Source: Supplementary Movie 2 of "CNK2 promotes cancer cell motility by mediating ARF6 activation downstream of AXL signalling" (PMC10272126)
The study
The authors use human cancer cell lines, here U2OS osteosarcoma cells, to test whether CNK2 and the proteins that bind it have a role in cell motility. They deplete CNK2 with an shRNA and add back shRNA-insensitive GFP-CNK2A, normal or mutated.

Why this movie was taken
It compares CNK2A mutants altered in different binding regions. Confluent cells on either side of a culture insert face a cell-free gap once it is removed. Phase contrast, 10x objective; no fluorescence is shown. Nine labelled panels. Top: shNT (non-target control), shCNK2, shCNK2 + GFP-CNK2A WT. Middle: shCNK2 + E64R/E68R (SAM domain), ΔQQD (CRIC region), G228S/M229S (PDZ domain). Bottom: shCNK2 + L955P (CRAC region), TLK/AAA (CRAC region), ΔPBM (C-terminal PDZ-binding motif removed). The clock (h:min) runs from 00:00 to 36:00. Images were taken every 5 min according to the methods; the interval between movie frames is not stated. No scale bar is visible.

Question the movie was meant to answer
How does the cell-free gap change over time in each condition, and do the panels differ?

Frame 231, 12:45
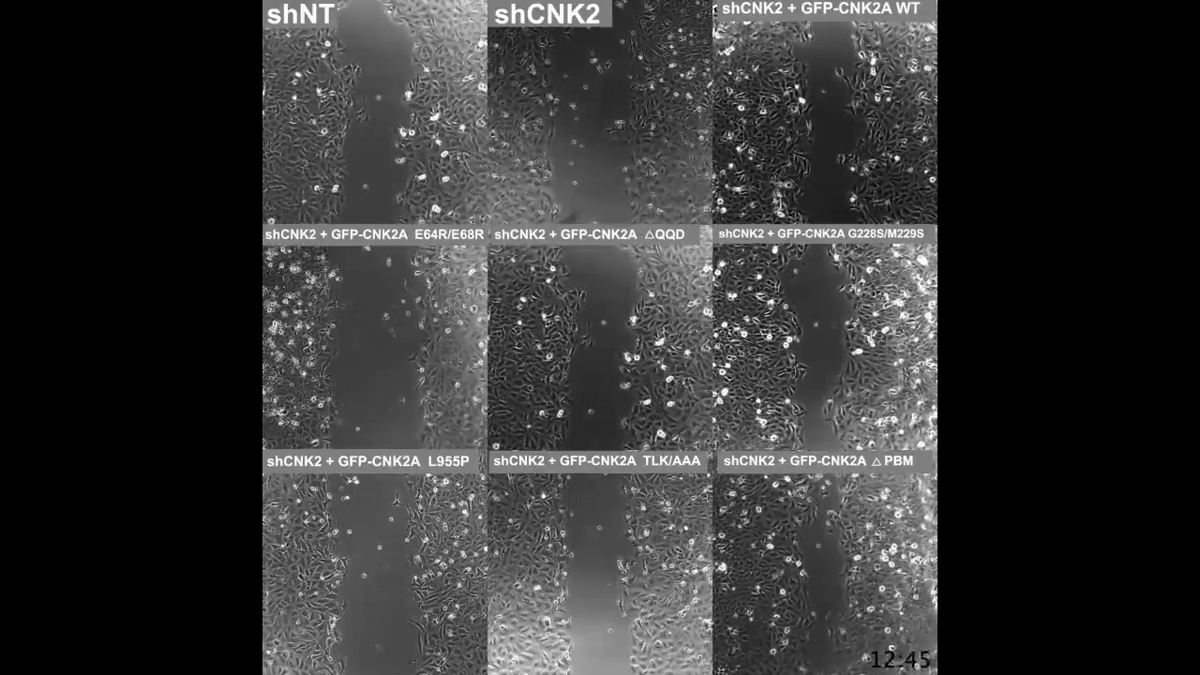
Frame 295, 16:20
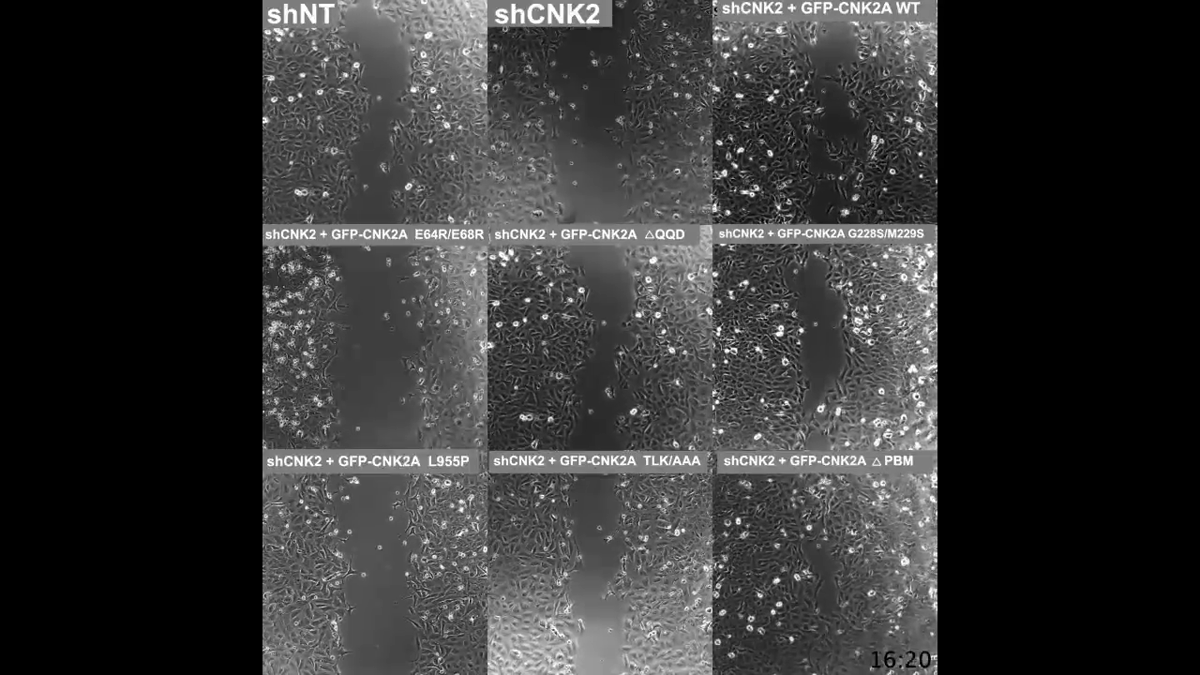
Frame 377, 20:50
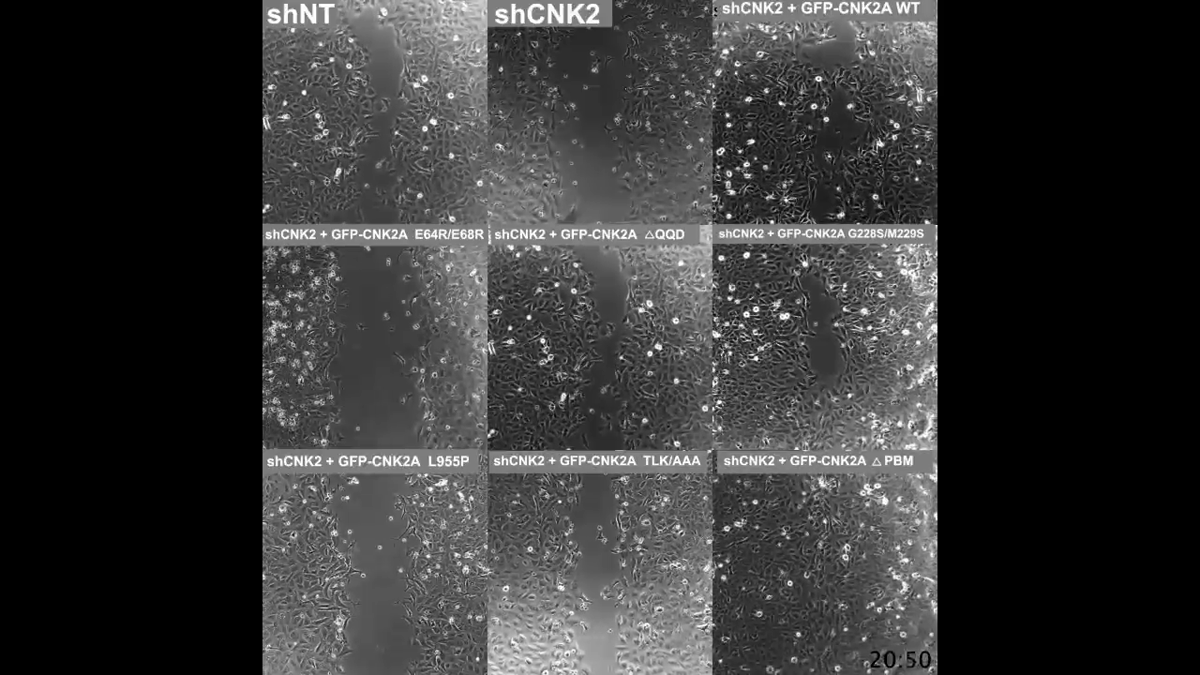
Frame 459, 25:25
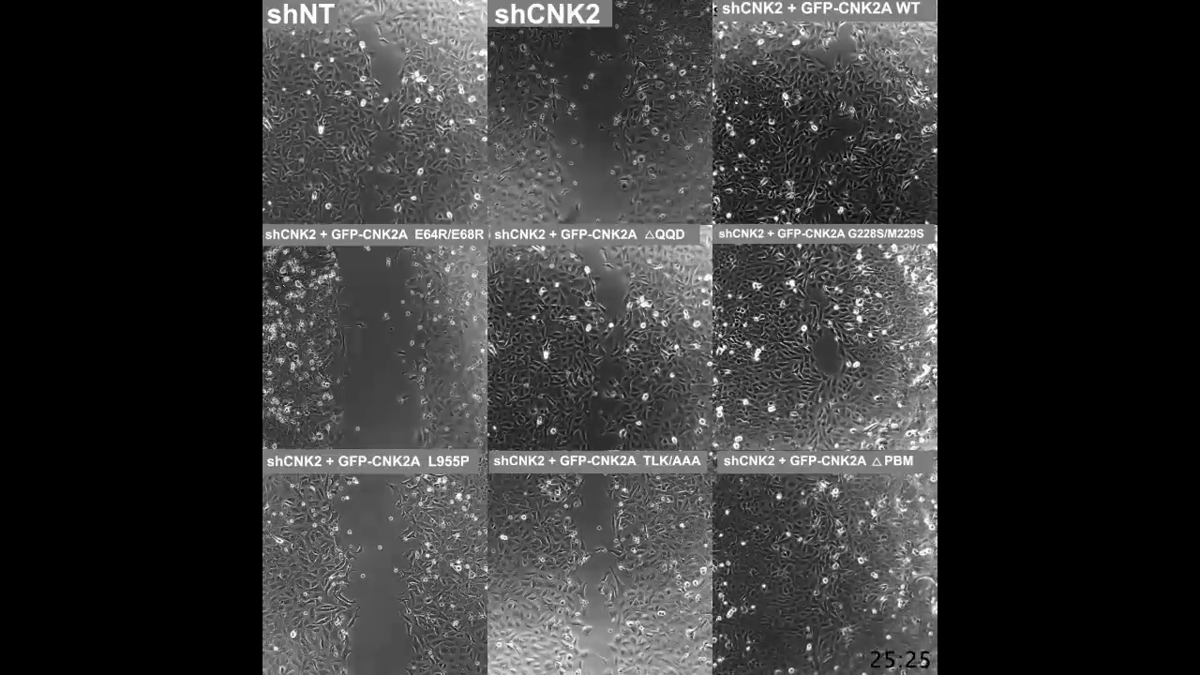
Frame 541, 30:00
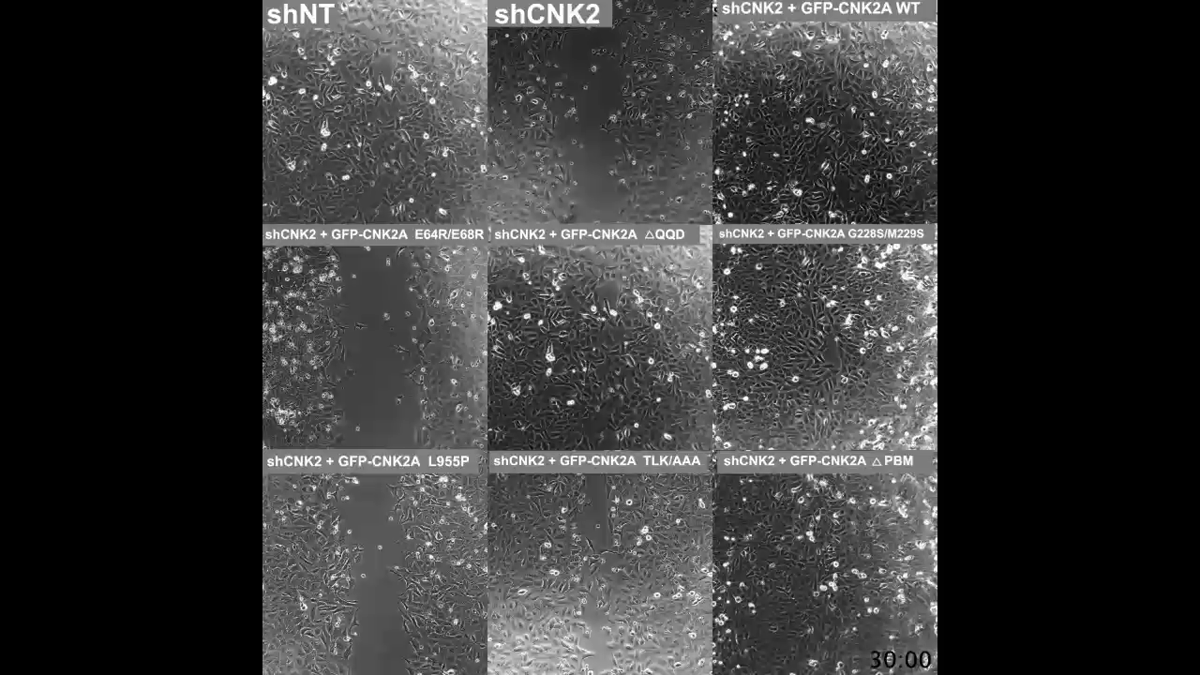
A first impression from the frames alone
A WT pocket stalls for about ten hours after bridging, then closes within a few hours. WT fronts cross most of the strip by about 15:15. The enclosed central pocket then keeps roughly similar width, by eye, until about 26:40. Its outline shifts, narrowing near 22:35 and looking broad again near 24:40, and thin cells enter it. It is nearly gone by 30:00. A steadily contracting purse-string or a constant crawling speed would not predict such a plateau. Inference: once neighbours meet, rim cells may lose inward polarity or be held by tension along the layer, so closure waits for a few cells to commit or for division to supply cells. This could also explain why WT finishes long after ΔPBM despite similar early advance.

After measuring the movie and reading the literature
One lobe of the pocket paused, then closed
The last hole in the wild-type rescue panel did not stall for ten hours as a whole, but one lobe a few cells wide stayed nearly the same size for about five hours and then closed within one to two, and one enclosed hole in another movie did much the same.

When two sheets of cells meet across a gap they touch first at a few places and leave holes. The first reader thought the central hole in the wild-type CNK2A panel stood still for about ten hours and then closed quickly.

What speaks against this comes first. The hole as a whole did not stall: from 18.1 to 26.7 h it lost 72-75% of its area at three thresholds. It was not enclosed until 16.1-16.7 h. The widening near 24:40 coincides with a step that recurs every 90 frames in non-closing panels too, as periodic video re-encoding would produce (inference). My own first reading, that the hole is eaten from its ends, also failed: both axes of its main piece shrink.

The reader was nevertheless partly right. Splitting the hole into two lobes shows different fates. The upper lobe shrank from 593 to 53 px2 between 21 and 26.5 h. The lower lobe stayed at about 330-400 px2 from 21.5 to 27 h, declined to 230 by 28.5 h and was almost gone by 29.5 h. Four thresholds agree, apart from the 25 h step, and the dark hole is plain to the eye.

Does it repeat? Of nine windows chosen by eye, two show a long hold followed by fast loss: this lobe and a hole enclosed by bridging cells in Movie 1's CNK2A panel, near-flat for 6.4-6.9 h and gone by about 28 h. A third is flat for over 5 h but then fades slowly, one depends on threshold, and five show 1.1-3.6 h. Both G228S/M229S windows shrink with no long hold. Movie 4 could not be used.

The likeliest explanation is that a hole a few cells wide closes when one rim cell turns in and spreads, so the wait varies by chance (inference). Tension along edge-parallel cells, lost polarity or waiting for division remain untested, because phase contrast shows none of them. The idea that a hold makes WT finish after dPBM is not supported: dPBM was ahead by 10 h, and the paper's closure and velocity plots are similar for the two.

The paper outlines leftover holes in stills; I found no plot of their size over time. Published work describes local halts of gap edges (PMC4510701) and fibroblasts moving along a rim (PMC4799373), so this is at most a new case of a known kind.

Separately, the shNT and dQQD panels show the same footage.

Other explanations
1. An active hold at small enclosed holes (lost inward polarity, tension along edge-parallel cells, or waiting for division): about 20%. For: two holds followed by fast loss. Against: only 2 of 9; no markers; no test of division.
2. Compression or thresholding makes the flat phase: about 12%. For: periodic bumps and low late-cycle slopes. Against: the WT lobe hold spans the 25 h re-encoding step, holds at four thresholds and is visible by eye; the upper lobe shrank in the same frames.
3. Thinly spread cells hidden in the hole: about 8%; smooth dark interior until about 28.7 h, but faint lamellae cannot be excluded.
4. Whole-pocket ten-hour stall as first written: at most 2%; 72-75% area loss.
5. A WT-specific hold explaining later finish than dPBM: about 3%. dPBM had less gap already at 10 h (0.40 against 0.48); one field each; the paper shows similar closure and velocity for WT and dPBM.
6. My earlier reading that the pocket is eaten from its ends at constant width: withdrawn. Main-piece axes both shrink (WT 69x34 at 17.0 h to 37x16 px at 26.7 h at threshold 0.1; G228S 48x26 to 27x16 px, 23.2-28.7 h); the length loss came largely from lobes pinching off.

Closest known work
PMC4510701 (opened, passages): MDCK gaps close with near-linear area loss, but edges bulging into the gap 'remained on halt' until neighbouring edges caught up. Same: local halts while other parts advance. Differs: epithelial cells, designed gaps, halts of an edge segment rather than of a whole small hole. PMC4799373 (opened, passages): fibroblasts in 3D tissues migrate along the wound edge and closure rate is constant until closed; in their 2D assays raising Rho slowed closure. Same: mesenchymal cells lying along a rim. Differs: 3D, no plateau. PMC13404738 and PMC12527913 (abstracts only): growth-driven closure; curvature-dependent modes. PMC13469578 (abstract only): persistent holes arising spontaneously in MDCK monolayers. Left as new: only the hours-long hold and fast loss of a few-cell hole in U2OS, 2 of 9 windows.

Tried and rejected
Title claim of steady shrinkage with lengthwise closure: rejected after the lobe and axis measurements. Single-piece tracks jump when the pocket splits and depend on threshold. 3 h rim-speed windows include the re-encoding bumps. The two-fold late rise in speed per rim length (about 0.7 to 1.4 px/h) is exposed to the same bumps and to perimeter error. Thresholds above 0.1 confuse blurred cells with gap. Automatic tracks in Movies 1 and 3 are noisy. Frozen frames only at 3, 93, 183. Not run: rim-cell tracking, division counts, random choice of windows. Side finding: the shNT and dQQD panels of this movie show the same footage (correlation 0.96-0.99 after a fixed 225 px shift, five frames). Whether the Fig. 3m stills also coincide could not be decided.

